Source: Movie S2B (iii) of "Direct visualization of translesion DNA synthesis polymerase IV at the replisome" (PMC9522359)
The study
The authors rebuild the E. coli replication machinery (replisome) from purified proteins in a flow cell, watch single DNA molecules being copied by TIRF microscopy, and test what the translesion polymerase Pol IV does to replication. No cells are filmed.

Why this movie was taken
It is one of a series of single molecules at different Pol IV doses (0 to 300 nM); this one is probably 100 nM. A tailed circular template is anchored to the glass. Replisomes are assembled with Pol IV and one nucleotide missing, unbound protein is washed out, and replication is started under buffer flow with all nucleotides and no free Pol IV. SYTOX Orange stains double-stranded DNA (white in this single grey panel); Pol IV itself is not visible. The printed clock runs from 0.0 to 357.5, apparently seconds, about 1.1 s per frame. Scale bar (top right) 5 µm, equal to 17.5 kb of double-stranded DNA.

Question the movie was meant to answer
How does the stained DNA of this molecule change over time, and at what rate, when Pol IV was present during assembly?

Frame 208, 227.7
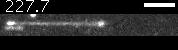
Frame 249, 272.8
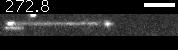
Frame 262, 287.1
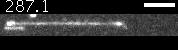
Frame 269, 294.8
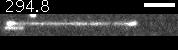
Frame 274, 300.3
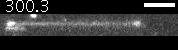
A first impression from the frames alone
Slow growth with a dark stretch behind the fork, then a burst that restores the average: possible transient uncoupling of lagging-strand filling. Frames: tip growth falls to about 65 bp/s for about 50 s while a weakly stained stretch opens right behind the tip. The tip then runs at about 600-900 bp/s and the stretch regains part of its stain. By the notes' estimates, total stain rises slowly in the slow phase and in proportion to length in the burst, and the average across both phases (about 260 bp/s) is close to the earlier pace. Established: SYTOX stains duplex, and SSB-coated single strand can be compact and dark. Inference: DnaB and the leading strand kept going while Okazaki synthesis lagged, so the apparent rate is that of filling and not of the fork. If so, duplex length versus time would misreport fork speed in just the experiment meant to measure Pol IV slowing. A fork that really paused and then ran fast is not excluded.

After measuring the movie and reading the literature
Replication tip jumps, leaving a brief unstained gap
A copied DNA molecule nearly stopped lengthening, then its end jumped forward in one frame, leaving a poorly stained link that regained stain as growth ran fast; a short single-stranded gap behind the copying machine would explain it, but single strand was not imaged.

The mechanism needs a single-strand signal beside the duplex stain, and these movies have none. What follows separates what is seen from what is inferred.

In this assay a duplex circle pays out a tail as it is copied. Leading synthesis keeps the circle duplex, so tail stain mostly reports how much displaced strand the lagging polymerase has filled. The first reader saw the tail nearly stop, a weakly stained stretch open behind the tip, and then rapid growth. Measurement agrees: 64±4 bp/s in frames 211-257 and 740±25 bp/s in 258-277, with stain just behind the tip down to 0.73 of the old tail.

Two details were missed. The burst opens with a jump of about 3 kb in one frame, too fast for synthesis. The place the tip left is poorly stained (0.38) and regains stain there, to 1.08, over about 5 s. The jump precedes a brightness step by about three frames and the neighbour is still, but the recovery spans that step. The old tail moves 1.25-1.75 px of the 5.4. The tip gained no stain in the slow phase, so duplex was not collecting there.

The simplest reading is a short unfilled, compact or looped single strand that was released and then filled. The Start buffer has SSB and primase but no free polymerase holoenzyme, so such gaps should last.

How general is it? Ten jumps were flagged in four molecules. Two clearly open a dark link, one here and one in sm07; two do so weakly; six do not. Only the main event refilled quickly. In sm07 the link lasted about 49 frames and its recovery coincides with another brightness change. So this is an occasional event and not a rule. sm04, no Pol IV by file order, also jumps after a pause, so nothing here is specific to Pol IV.

The reader's larger claim, a fork at its usual pace throughout, is not shown. It needs roughly 13-15 kb of hidden single strand; the visible link is about 3 kb. After the jump, stain follows length, which fits a fast fork as well as filling.

The paper plots this molecule as a 27 s pause and an 802 bp/s burst, against about 50 s on the movie clock; I could not settle that. The text and figures I read do not discuss the link. Stop-and-go polymerases are known, and gaps between Okazaki fragments have been marked with SSB. What remains is one well-seen opening and recovery of such a link, and a caution that edge-tracked length can include jumps that are not synthesis.

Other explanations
1. Whole fork paused, then ran fast (the paper's description). For: total stain hardly rises in the slow phase; in the burst stain follows length; 740 bp/s is in the published range. Against: it does not explain the one-frame jump or dark link. Stain reports only the lagging product, so for the bulk of the burst it cannot be told from uncoupling. About 0.55 for the bulk; compatible with a small gap.
2. Tip stuck to glass, then freed. Against pile-up: tip stain does not rise, and the tail shifts only 1.25-1.75 px. Sticking without pile-up, beside a gap, remains possible and would suit the 6 jumps with no dark link. About 0.2.
3. Release of a lagging-strand loop: fits sudden lengthening with mixed stain and is a form of the best explanation; sudden lengthening on loop release is described for phage T4.
4. Flow, gain or dye change as cause of the jump. Against: the jump precedes the brightness step by about 3 frames and the neighbour's end is still. About 0.03. A nonlinear gain effect on the recovery ratio is less firmly excluded.
5. Dark link lifted out of the evanescent field: not excluded; the sm07 gap stays dark for about 49 frames between stained flanks. About 0.1.

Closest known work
Nearest paper opened: PMC6486552 (passages), rolling-circle DNA with labelled SSB. With free polymerase no SSB-sized gaps remain; with pre-assembled polymerase and none free, SSB marks gaps between Okazaki fragments; SYTOX imaging there lacked the resolution to see gaps. Same: gaps expected when no free polymerase is present. Left as new: a link wide enough to see in SYTOX, opened by a one-frame jump and regaining stain in real time, in one molecule.
PMC8085672 (review, opened, passages): summarises Graham, Marians and Kowalczykowski 2017, in which leading and lagging polymerases start, stop and move independently. Same: stochastic uncoupling. The original, PMC5548433, was tried and is not in the open collection, so it may already describe such links. From memory only (a lead): it reports helicase unwinding on, slowed, during polymerase pauses.
PMC13276069 (opened, passages): change-point tracking of pauses; nothing on jumps or dark links in the passages read.
PMC4041431 (listed; not opened): lagging-strand events affect speed and processivity.

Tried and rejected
A check tracking (locked to anchor) and a check (failed) discarded. Tip pile-up: not supported, tip stain flat. Brightness or flow step as cause of the jump: rejected by timing and the still neighbour. Whole-tail stretching: explains only 1.25-1.75 of 5.4 px. Pol IV-specific effect: not supported; a jump after a pause is also in sm04, no Pol IV by file order, though its dark link is weak. A general rule that jumps open dark links: not supported, 6 of 10 do not. The automatic vacated-stain value for the main jump in a check (1.05, then 0.80, 0.90, 1.13) is much less dark than the lab-frame profile (0.38) because its window sat on the old tip centre and took in a different width; I rely on the profile, but the choice matters. sm07 ratios are distorted by saturation (129 saturated pixels near the jump; tail reaches 255). sm02 tracking spoiled.

